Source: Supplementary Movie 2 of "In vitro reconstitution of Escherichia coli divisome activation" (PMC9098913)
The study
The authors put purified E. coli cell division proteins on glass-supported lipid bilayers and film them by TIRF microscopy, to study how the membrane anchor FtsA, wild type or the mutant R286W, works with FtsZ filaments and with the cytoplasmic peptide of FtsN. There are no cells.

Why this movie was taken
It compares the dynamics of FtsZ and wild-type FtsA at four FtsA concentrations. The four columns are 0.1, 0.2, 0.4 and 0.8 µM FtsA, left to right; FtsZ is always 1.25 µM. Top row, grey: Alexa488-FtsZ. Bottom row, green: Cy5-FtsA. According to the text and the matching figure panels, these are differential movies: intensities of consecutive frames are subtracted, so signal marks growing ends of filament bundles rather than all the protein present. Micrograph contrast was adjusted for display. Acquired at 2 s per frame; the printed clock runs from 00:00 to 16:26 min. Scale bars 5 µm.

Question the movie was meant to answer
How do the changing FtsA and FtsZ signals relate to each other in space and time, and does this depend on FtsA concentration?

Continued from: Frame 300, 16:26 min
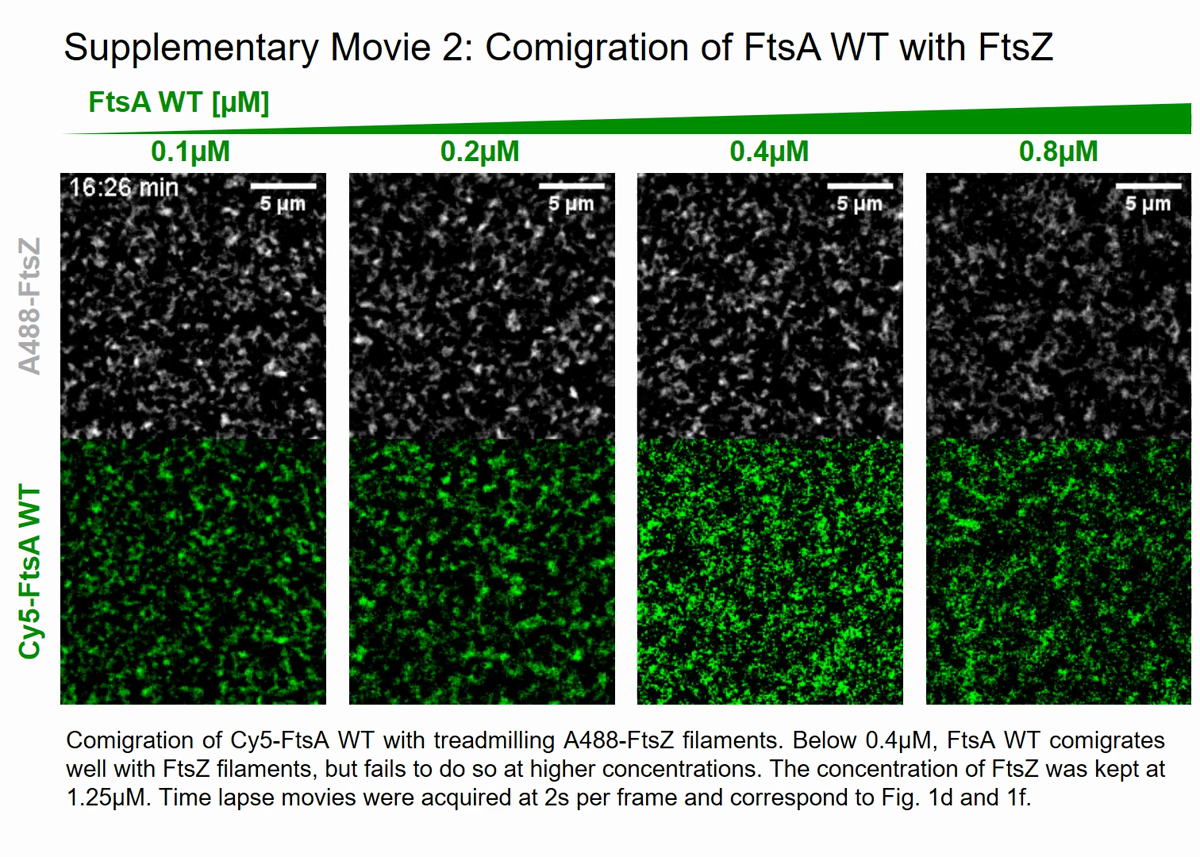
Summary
FtsZ polymerises with GTP and treadmills on the membrane, gripped through its C-terminal tails by FtsA, which inserts a helix into the lipid. From 00:00 to 16:26, FtsZ keeps renewing its growth patches and short strands on all four membranes, its growth sites advancing at about 50 to 60 nm/s. Its growth signal dims by about a quarter at 0.8 µM FtsA, without stopping.

At 0.1 and 0.2 µM, FtsA's gains form FtsZ-sized patches that shift as far as FtsZ's in the same time, as expected if growing filaments recruit FtsA. The 0.2 µM patches broaden around 05:42, 08:00 and 12:12 and recover each time, probably because of focus. At 0.4 µM, FtsA is clumpier until about 02:00, then granular, and follows FtsZ only weakly. At 0.8 µM, FtsA stays speckled from 00:00, with broad surges, such as at 13:34, that FtsZ does not share and that match slight brightening of the whole FtsA layer.

Excess FtsA stays on the membrane as a nearly uniform layer, perhaps self-associated, while filaments turn over on it.

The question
FtsA's gains follow FtsZ's in place, size and pace at 0.1 and 0.2 µM, and largely stop doing so at 0.4 and 0.8 µM, although FtsZ keeps growing there. Frame by frame the two patterns correlate at about 0.6 and 0.5 at the low concentrations and 0.2 at both high ones (0 is chance). The best match at low concentration falls within about one frame (3 s), with FtsA at or just after FtsZ; if the channels were recorded in turn, that could add a small lag. The relation therefore depends on FtsA concentration and changes between 0.2 and 0.4 µM, in agreement with the authors' caption. The contrast is visible at 00:00, 04:36, 13:44 and 16:26; 08:00 is less clean at 0.2 µM.

The movie answers most of the question. Comigration shows in the average over many patches, though individual ends cannot be followed. The weak remaining correlation at high FtsA could be a minority of FtsA still on filaments or slight spill of FtsZ's fluorescence. Noise from the dense layer exaggerates the mismatch, but R286W at the same concentrations correlates at 0.7 to 0.8, so abundance alone does not cause it. The cause is not tested here.

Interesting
First, FtsZ treadmills at much the same speed for sixteen minutes where most FtsA no longer follows it. Turnover may need anchoring but not an anchor that moves with the filament. I am confident of the persistence; the slight slowing, from about 60 to 50 nm/s at 0.2 and 0.8 µM, could be focus. FtsZ subunit lifetime could be measured across FtsA concentrations.

Second, FtsA at 0.8 µM gains signal across nearly the whole field by 13:34 and loses this within about 10 s. The unsubtracted layer brightens by under 1% at that moment, so a brightness change is much more likely than cooperative binding. Confidence is moderate; an inert Cy5 membrane marker would settle it, and FRAP or single-molecule dwell times would show how static the layer is.

Third, FtsA at 0.4 µM follows FtsZ slightly better in the first minutes (correlation 0.3, then 0.2), suggesting a membrane near a threshold. Cells hold about three to five FtsZ per FtsA [PMC7527988], which spans the change from 6:1 to 3:1 here. Confidence is moderate for the threshold and low for its drift, which focus could mimic. A finer titration, varying FtsZ too, would show whether FtsA density or the FtsA:FtsZ ratio sets it.

